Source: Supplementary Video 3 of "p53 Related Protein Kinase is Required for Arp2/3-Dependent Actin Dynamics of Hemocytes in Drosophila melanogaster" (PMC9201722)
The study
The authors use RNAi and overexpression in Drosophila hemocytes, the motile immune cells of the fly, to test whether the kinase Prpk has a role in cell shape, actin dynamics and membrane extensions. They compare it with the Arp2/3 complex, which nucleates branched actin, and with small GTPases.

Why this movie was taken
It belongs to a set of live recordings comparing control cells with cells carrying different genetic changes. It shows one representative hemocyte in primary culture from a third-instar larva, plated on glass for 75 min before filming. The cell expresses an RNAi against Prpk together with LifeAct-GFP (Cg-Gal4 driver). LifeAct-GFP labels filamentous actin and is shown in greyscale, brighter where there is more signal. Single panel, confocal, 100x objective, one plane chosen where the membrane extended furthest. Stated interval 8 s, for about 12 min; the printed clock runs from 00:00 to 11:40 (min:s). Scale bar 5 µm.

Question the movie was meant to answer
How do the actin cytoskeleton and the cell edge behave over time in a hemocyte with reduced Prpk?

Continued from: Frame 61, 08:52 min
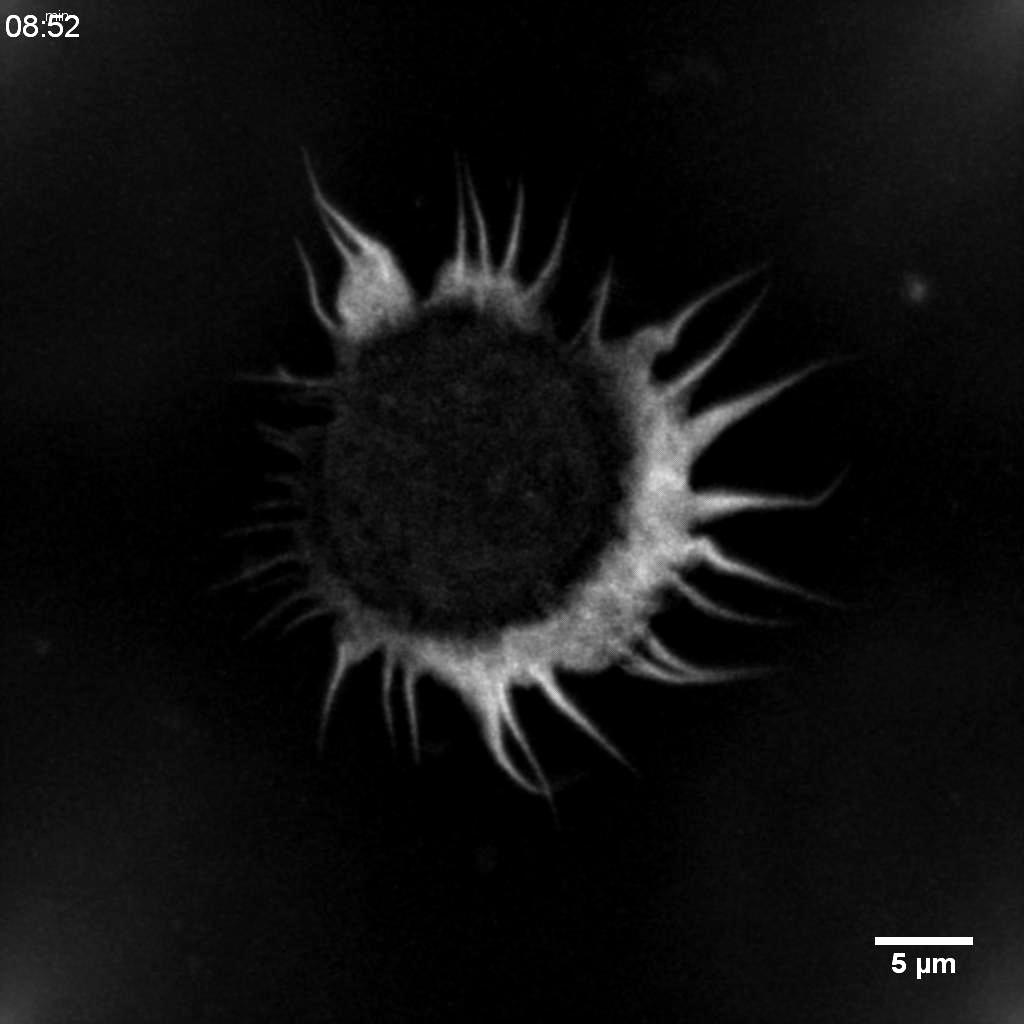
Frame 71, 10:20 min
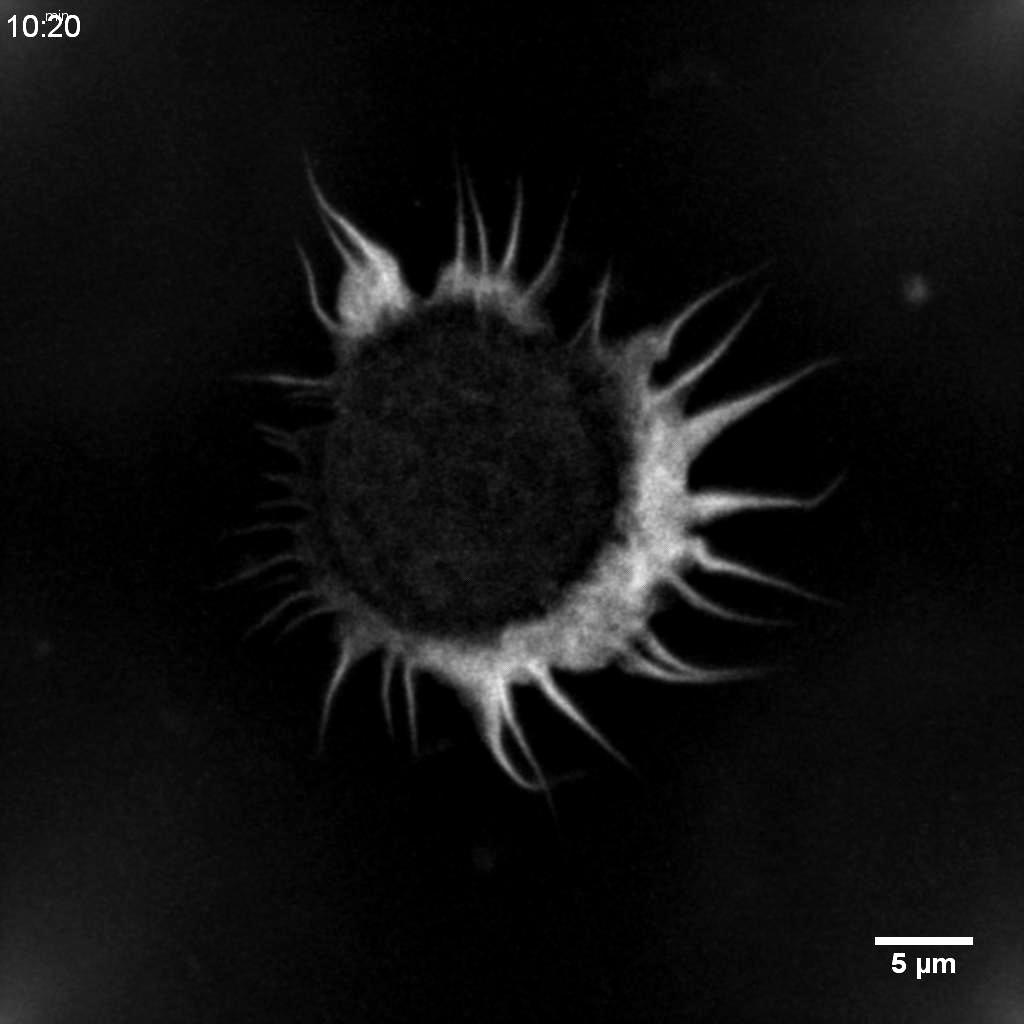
The hemocyte keeps its stellate framework and still does not spread, while the bends in its bundles are drawn into the rim. The kink of the hooked upper crescent-side spike first folds sharply against its web and then merges with it, about 1 µm farther in than before, so the shaft now enters the web more evenly. The corner on the bundle farther along the crescent also moves inward. Bends that travel to the rim before vanishing fit slow inward transport of the bundles, or of the rim itself, better than elastic recoil.

On the thin margin the spur behaves differently: within about 30 s, early in this interval, it folds away and the fine spike straightens into a smooth shaft. That is quick enough for release of a held bundle, although a membrane fold leaving the focal plane could look alike.

The webs again show no sign of advancing. The isolated tuft's web slims a little, tapering toward its spikes, and the upper crescent narrows slightly, so withdrawal or actin disassembly probably outweighs protrusion there, although dimming could also trim these edges. The crescent remains F-actin-rich, so the polarity of the rim outlasts its individual ruffles. Tying this weak protrusion to Prpk loss still requires the control cell.

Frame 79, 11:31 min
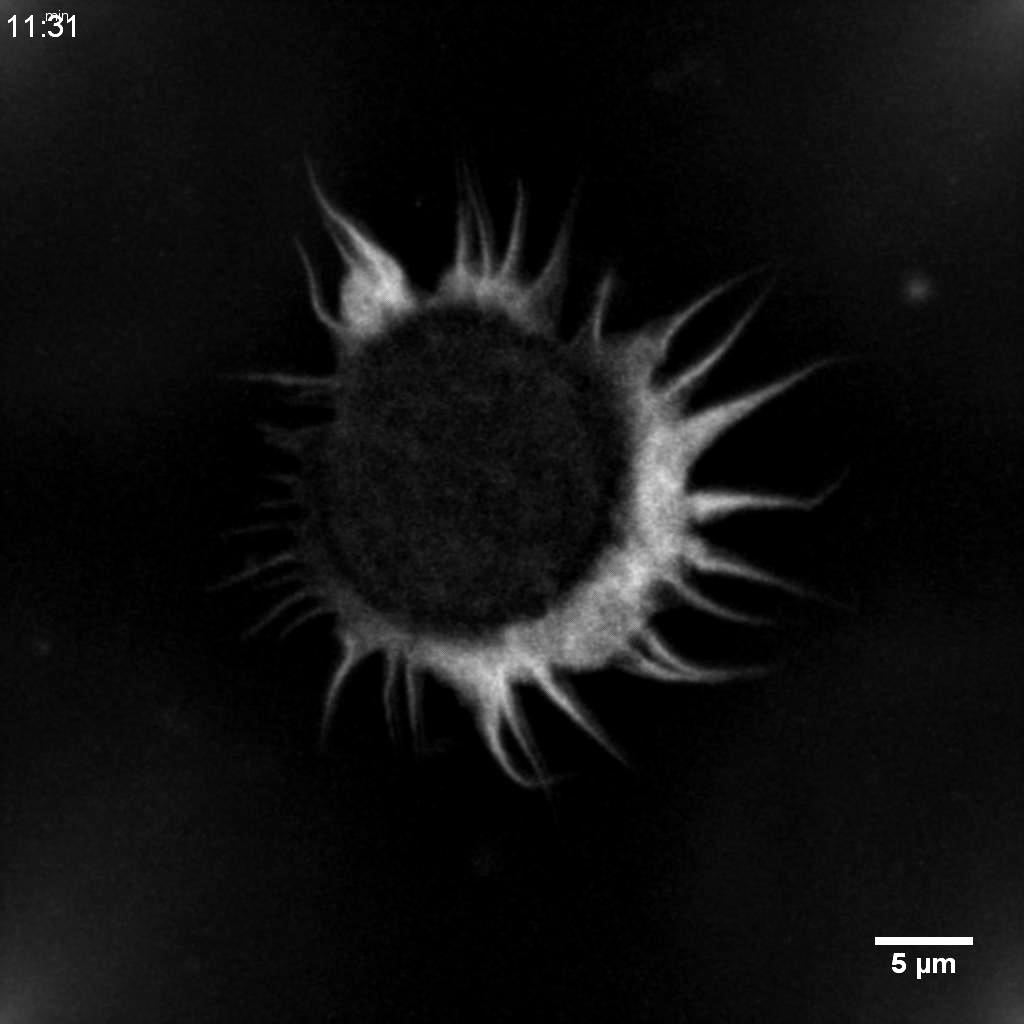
The hemocyte ends the interval still stellate, with its bundles drawn in further rather than its webs growing out. The bend on the bundle along the crescent moves another half micrometre inward and is nearly absorbed by the rim, so that spike leaves the cell almost straight. The web of the spike group beside the tuft keeps drawing back and its spikes stand out as separate bundles, while the tuft's web stays slim and brightens relative to the rest. Slow withdrawal or disassembly therefore still outweighs sheet-forming protrusion. The tip that crossed its neighbour and the angled tip at the crescent's middle keep their lengths, so the filopodium-like bundles outlast the webs at their bases.

The faint skirt beside the last spike of that group and the widened webs at 11:31 are not new membrane: they match the opening outline, because smoothing over time has mixed about an eighth of the first frames into this one. They give no evidence for renewed branched-actin protrusion. The F-actin-rich crescent keeps its place. Over nearly 12 min, actin rearranges around a persistent spike framework, without net spreading.

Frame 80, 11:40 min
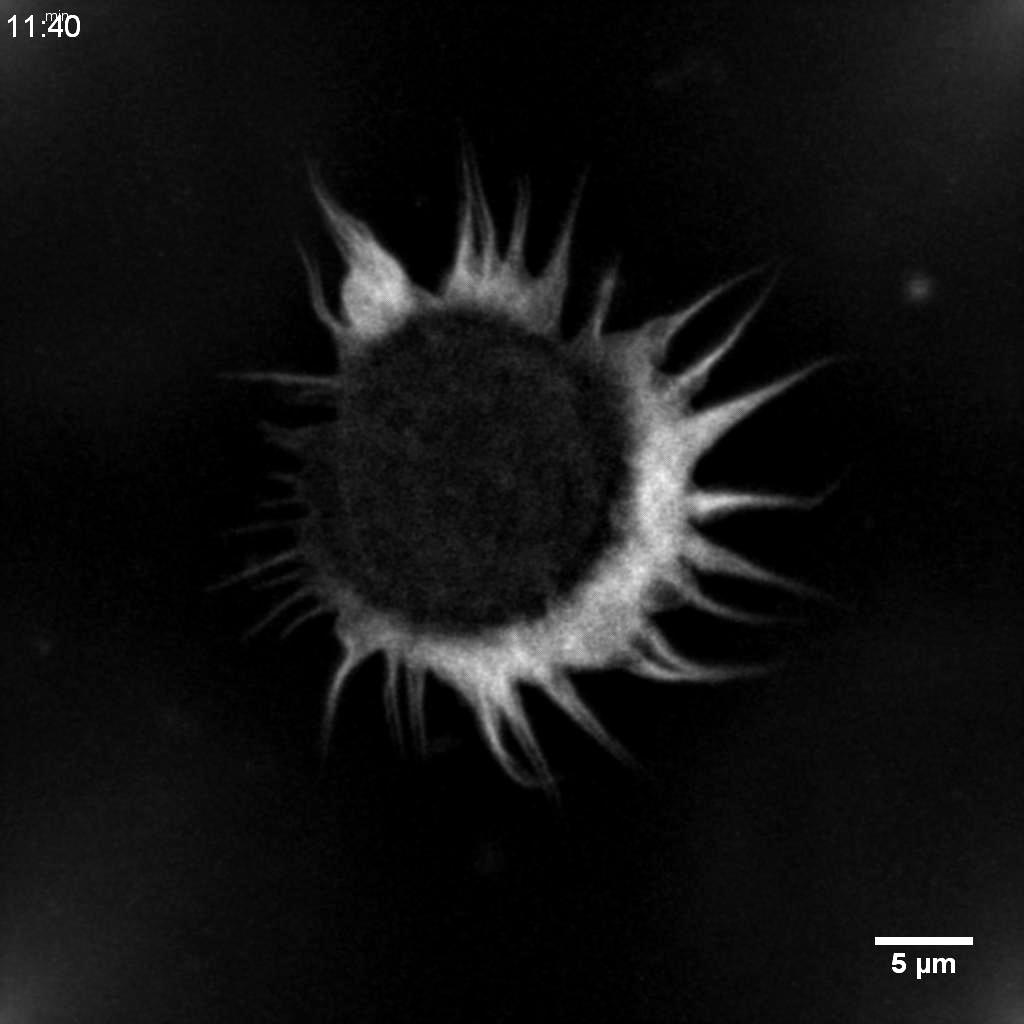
The hemocyte does not change in these last 9 s in any way that can be trusted. The sudden webs at spike bases along the crescent, the blurred tuft, the doubled spikes and the tips that look up to 1 µm longer all coincide with the cell's own outline at 00:00. This frame is a blend, with a bit over a third coming from the start of the recording and the rest from its end, so the apparent sheet growth and brightening are not protrusion, and nor are they hidden membrane coming into focus.

No late lamella should therefore be read into this Prpk-depleted cell. The comparison the blend makes by accident is still informative: old and new outlines lie close together along most shafts, so the spike framework and crescent persisted, while the old webs stand outside the recent ones, so the membrane between bundles has drawn back over the recording. One plane could still miss thin sheets, but none bridges the wide gaps here.

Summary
In hemocytes generally, branched actin pushes out a lamella, parallel bundles support spikes, and contraction, flow and disassembly return actin inward. This Prpk-RNAi cell, already attached at 00:00, keeps roughly 30 F-actin-rich spikes joined by small webs, with a thick crescent on one flank. Up to about 03:06, folds at the crescent's inner border form and fade, so actin or membrane is remodelled inside a steady outline. From about 04:34, several bundles bend near their bases, and over the next minutes the bends travel toward the rim at about 0.3 µm/min and are absorbed. Two tips grow meanwhile: one turns off at an angle and one crosses its neighbour. The web of the spike group beside the tuft draws back, and the F-actin-rich area falls by about a fifth by 11:13, more than uniform dimming would give, though focus drift may contribute. The crescent persists, and no web bridges the wide gaps. The webs at 11:31 and 11:40 come from blending with the opening frames and are not growth.

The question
In this cell, F-actin is concentrated in a polarised rim and long-lived spikes, and the edge does not spread but slowly draws in between its bundles. Remodelling is local: folds turn over, bases shift, bundles bend and a few tips extend. Frames 03:06, 06:03, 08:52 and 10:20 show this best; 00:00, 11:31 and 11:40 are blends. The movie answers the descriptive question partly: one plane and dimming obscure thin membrane and tips, and LifeAct-GFP does not measure filament turnover or force. In the companion movies, the control cell keeps a broad, smooth-edged disc of nearly constant area, whereas the cell depleted of the Arp2/3 subunit Arpc4 is spiky and lacks a broad lamella. The Prpk cell thus resembles the Arp2/3-depleted one in losing its sheet, although its outline is rounder and its rim more continuous. One cell per condition cannot show that Prpk loss caused this or acts through Arp2/3.

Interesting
First, some spikes grow at the tip. The spike near the crescent's middle extends about 1.5 µm by 04:34, turning off at an angle; later its tip nearly stops while the bend behind it moves inward by about 0.5 µm. A second tip extends about 2 µm past its neighbour around 06:03. This suggests tip assembly balanced by rearward movement, against uniformly anchored retraction fibres. Confidence is fairly high for growth, low for the balance. Membrane, Enabled and adhesion markers in z-stacks would test it.

Second, three bends move into the rim instead of springing back, while a spur on a thin-margin spike collapses within about 30 s. Rearward flow, a withdrawing rim, or twist in the bundle could do this; filopodia of other cells buckle as twist builds up in the actin shaft (PMC8960877). Confidence is high for inward movement of the bends, low for its cause. Actin speckles, laser cutting, myosin inhibition and talin imaging could separate these.

Third, the crescent outlasts its folds, suggesting stable polarity with local actin turnover. Confidence is high for persistence, low for mechanism, since a thicker or tilted rim could also look brighter. FRAP of actin, labelled SCAR or Arp2/3, and volumetric imaging against a membrane marker, in control and rescued cells, would test it.

